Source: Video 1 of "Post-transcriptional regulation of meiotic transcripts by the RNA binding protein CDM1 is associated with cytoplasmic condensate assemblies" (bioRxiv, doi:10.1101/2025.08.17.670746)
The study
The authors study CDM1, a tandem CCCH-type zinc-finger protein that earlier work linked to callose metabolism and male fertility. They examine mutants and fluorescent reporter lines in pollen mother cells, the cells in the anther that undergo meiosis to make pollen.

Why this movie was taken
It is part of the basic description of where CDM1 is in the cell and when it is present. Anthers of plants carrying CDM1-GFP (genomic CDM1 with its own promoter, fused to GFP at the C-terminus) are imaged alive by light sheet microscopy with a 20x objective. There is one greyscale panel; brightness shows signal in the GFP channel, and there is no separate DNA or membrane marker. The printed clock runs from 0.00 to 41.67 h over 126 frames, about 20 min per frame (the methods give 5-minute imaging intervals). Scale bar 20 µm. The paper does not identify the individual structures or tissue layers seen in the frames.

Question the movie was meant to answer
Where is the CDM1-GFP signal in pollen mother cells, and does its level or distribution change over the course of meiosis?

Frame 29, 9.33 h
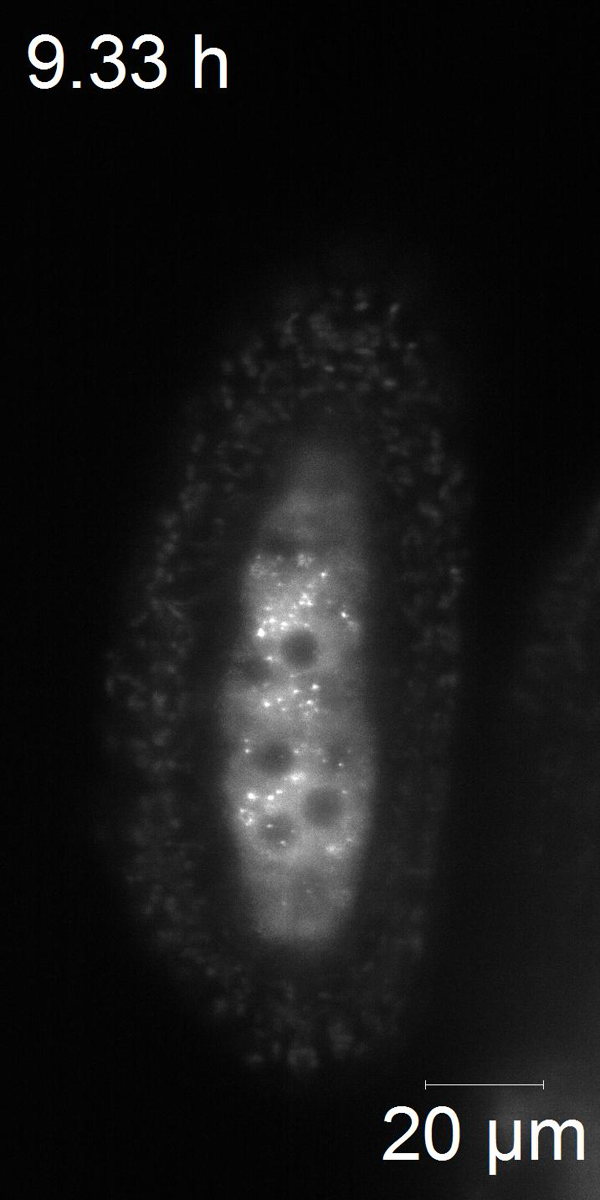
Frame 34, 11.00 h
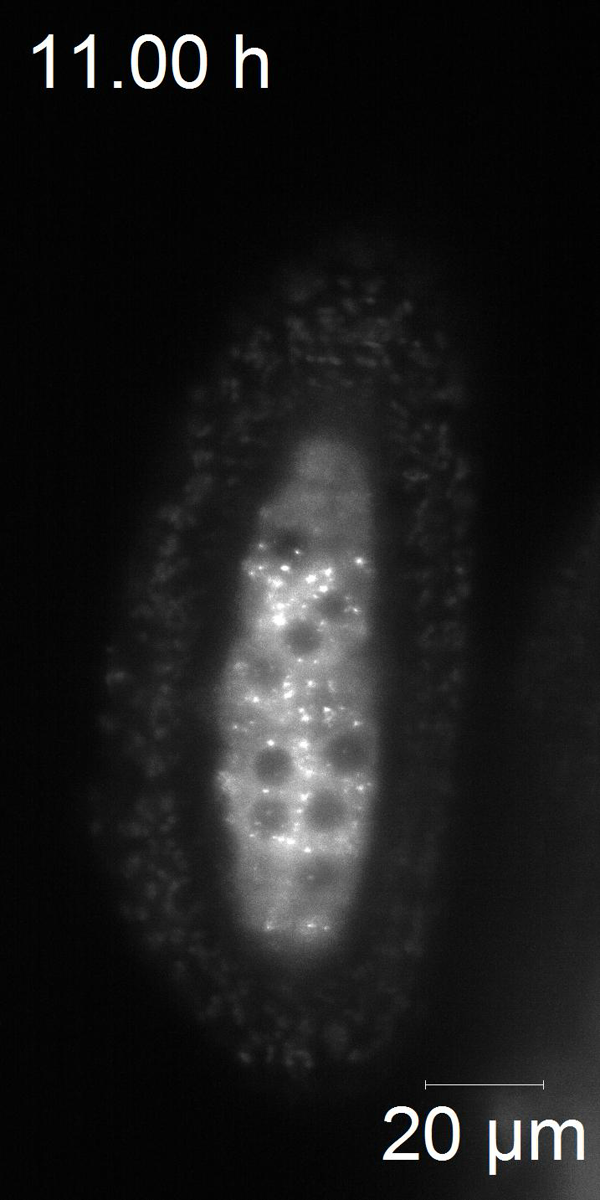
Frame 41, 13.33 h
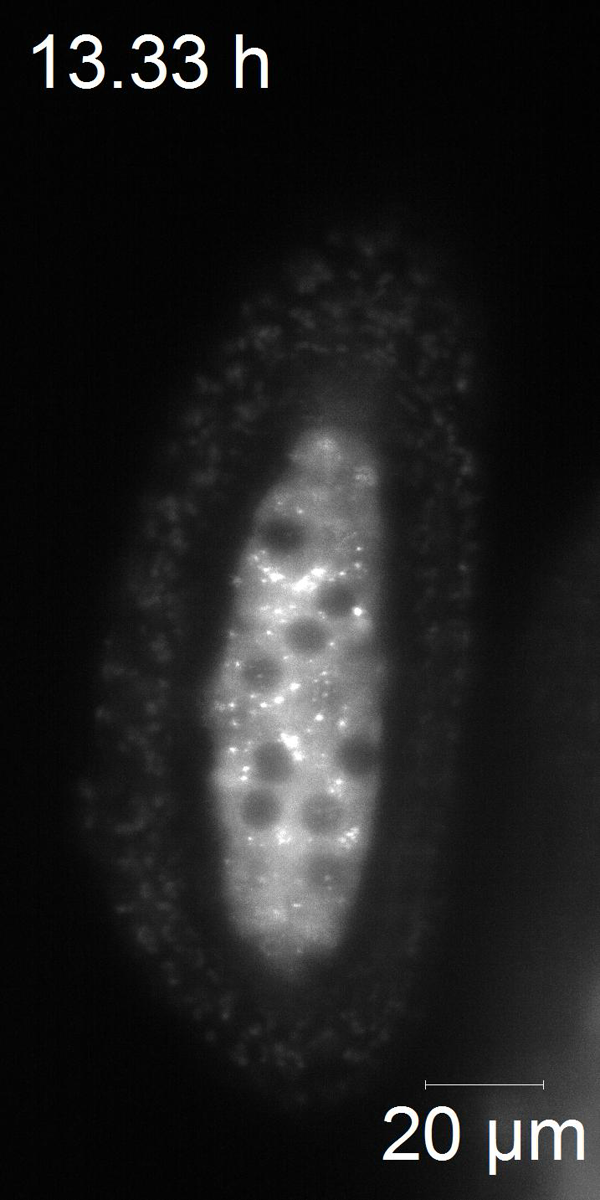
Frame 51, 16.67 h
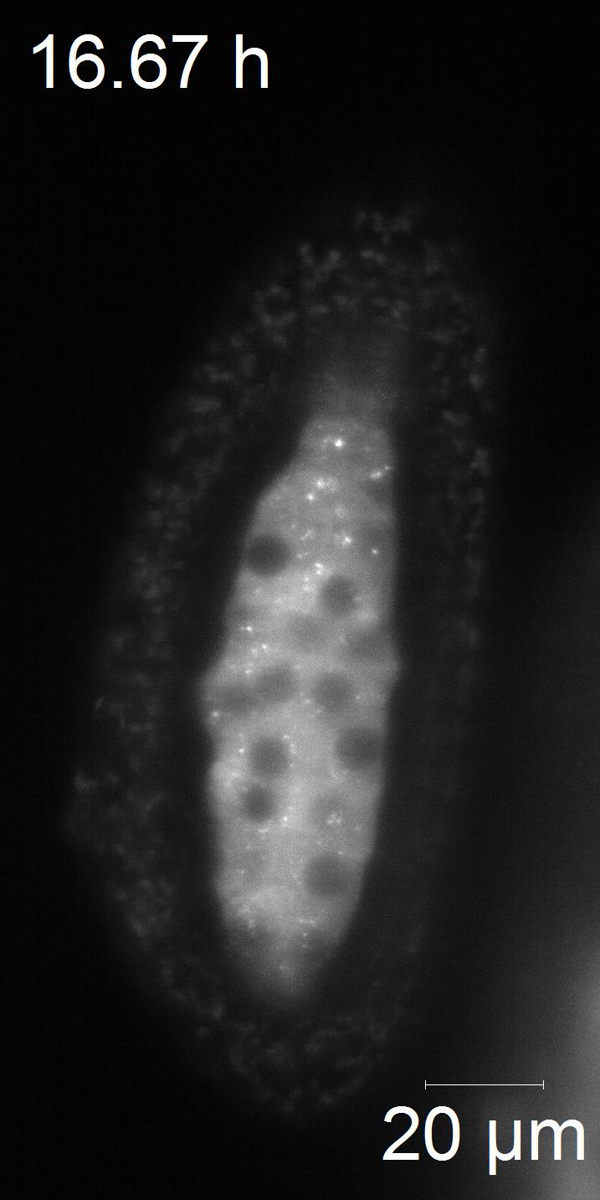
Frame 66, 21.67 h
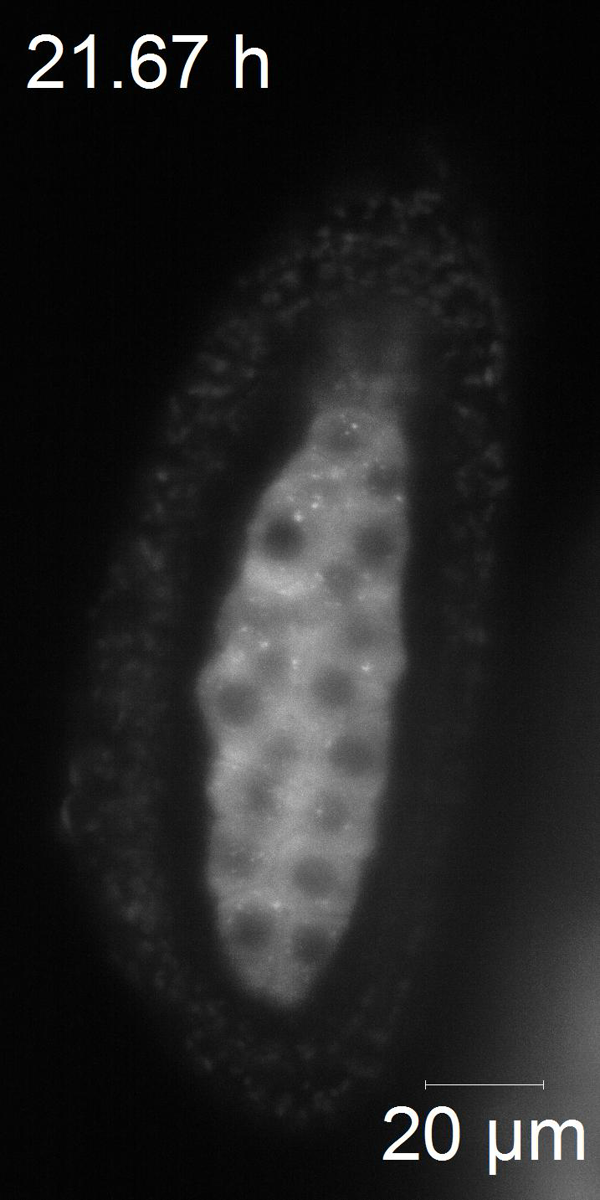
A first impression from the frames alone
CDM1 leaves its granules in mid-prophase while diffuse CDM1 stays high. Seen: granules are abundant from about 9 to 14 h, then shrink and fade from about 14.3 h. By 16.67 h about a third of the granule signal remains, while the diffuse cytoplasm has fallen by only about 4%. Nuclei stay round and intact for roughly 9 h more. Granules first appeared at a lower diffuse level (about 6.7 h) than the level at which they disappear, so simple concentration-driven condensation cannot explain the cycle. Inference: a timed prophase switch, such as a change in RNA partners, phosphorylation or translational state, releases CDM1 or dissolves the bodies. If the bodies persist without CDM1, this is selective client exit. Established: some plant tandem CCCH proteins enter P-bodies and stress granules.

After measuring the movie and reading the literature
Meiotic RNA granules fade long before nuclear breakdown
In one living Arabidopsis anther, all 7 pollen mother cells that could be followed lost most of their bright CDM1 granule signal 8-12 hours before the nuclei broke down, while the evenly spread CDM1 changed by no more than about 12%; the paper's text places this loss after nuclear breakdown.

Pollen mother cells make mRNAs in meiotic prophase and translate some of them only later. CDM1 binds such messages and gathers in cytoplasmic granules, so the moment the granules come apart may bear on when messages are freed.

What could not be tested comes first. There is one movie of one anther in what appears to be one optical layer, without chromosome or granule markers. Replication, depth, exact stage and mechanism are therefore untested.

Within that limit the observation holds. Seven cells could be followed from before to after the event. In 7 of 7 the granule signal fell between about 13 and 16.7 h, by 55-91%, while diffuse CDM1 changed by +2 to -12%. In 6 of 6 cells with a usable earlier window, granule signal was lower afterwards at similar diffuse brightness. Nuclei broke down only at 25.3-27 h. Dimming or blur alone does not reproduce the loss, and saturation in early frames hides part of it.

Several measurements count against a tidy story. At matched brightness, zone counts fall in the three middle zones but not in the upper one and hardly in the lowest. Two of seven cells had already lost half of their foci earlier. Focus worsens in five of seven cells by 19 h, so the later part of the decline is partly optical. 'About a third remaining' depends on threshold, 31-55%. The process is a break at about 14 h followed by a long decline and clearance at nuclear breakdown, not one switch. The steady diffuse level is weak evidence, because granules hold only 2-3% of the signal.

The matched comparison speaks against a fixed threshold concentration in the tracked cells. It does not say what changed. RNA helps CDM1 condense in vitro, yet G3BP5 RNA is abundant at pachytene; phosphorylation and exit from lasting bodies are equally open.

Published durations suggest early to middle pachytene, by inference only. The paper's text places dissolution after nuclear breakdown, but its fixed diakinesis cell and its megaspore series already show loss with no comment. The authors link dissolution at the divisions to G3BP5 and BT3 production; G3BP5 is still low at metaphase I, so visible granules may not be what maintains repression.

Verdict: real in one anther, partly in the paper. What is left is a timing correction and a matched comparison. Deciding test: z-stacks with CDM1, an M-body marker and a chromosome-axis marker.

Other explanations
1) Depth or focus drift: for, nuclear contrast worsens in 5 of 7 cells by frames 56-60, the locule grows, and blur lowers counts; against, by frames 50-52 contrast is within 0.06 in 7 of 7 yet spot signal fell 55-91%, 2 cells keep nuclear contrast while foci vanish, and blur keeps the summed signal. About 0.15 as main cause; likely adds to the later part.
2) Photobleaching or display scaling: scaling leaves counts unchanged, diffuse falls 2% by 16.67 h. About 0.03.
3) Fixed saturation concentration with falling CDM1: against, 6 of 6 tracked cells and 3 of 5 zones; for, counts in 2 of 5 zones fit it. About 0.1.
4) CDM1 exits while M-bodies persist: RBP47b speckles remain visible to tetrads (PMC13284301), but the preprint says SG components too are most prominent in prophase I. Not testable here; about even with whole-body dissolution.
5) Fusion into fewer, larger foci: against, sum and top amplitude both fall.

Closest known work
Nearest: source preprint 10.1101/2025.08.17.670746 (opened): same protein and movie, same dissolution, timed in text after NEB. Left as new: per-cell timing hours before NEB (7 of 7 cells, one anther) and the comparison at matched diffuse level (6 of 6).
PMC13284301 (opened): M-bodies with P-body core and SG-like shell; RBP47b speckles from late leptotene to tetrads; CDM1 dynamics not measured.
PMC6559805 (opened): stage durations; no RNA granules.
PMC9335048 (opened): AtC3H18, another CCCH protein, with reversible mRNP granules in pollen; different stage and trigger.
PMC13322200 (abstract only): yeast Rim4 phosphorylated and degraded at onset of meiosis II. PMC12420792 (abstract only): mouse ZAR1 degraded through KLHL8, linked to MARDO dissolution. Both lose the protein, unlike here.
No retrieved record reports CDM1 granule decline within pachytene; the search covered open PubMed Central titles and abstracts only.

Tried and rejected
First segmentation run gave no output, replaced. A 6% threshold was rejected because counts stay at 30-36 just after NEB when no foci are visible. Scaling, haze and blur applied to frame 40 do not reproduce the decline alone. Zone averages were not enough, since cells enter and leave the layer, so nuclei were tracked. Reading the zone order as developmental coupling was dropped: the middle both forms and loses foci earlier, but NEB begins at the bottom. 'Single switch complete by 17 h' was rejected. Frames from 35 h were excluded (mask takes in somatic autofluorescence).

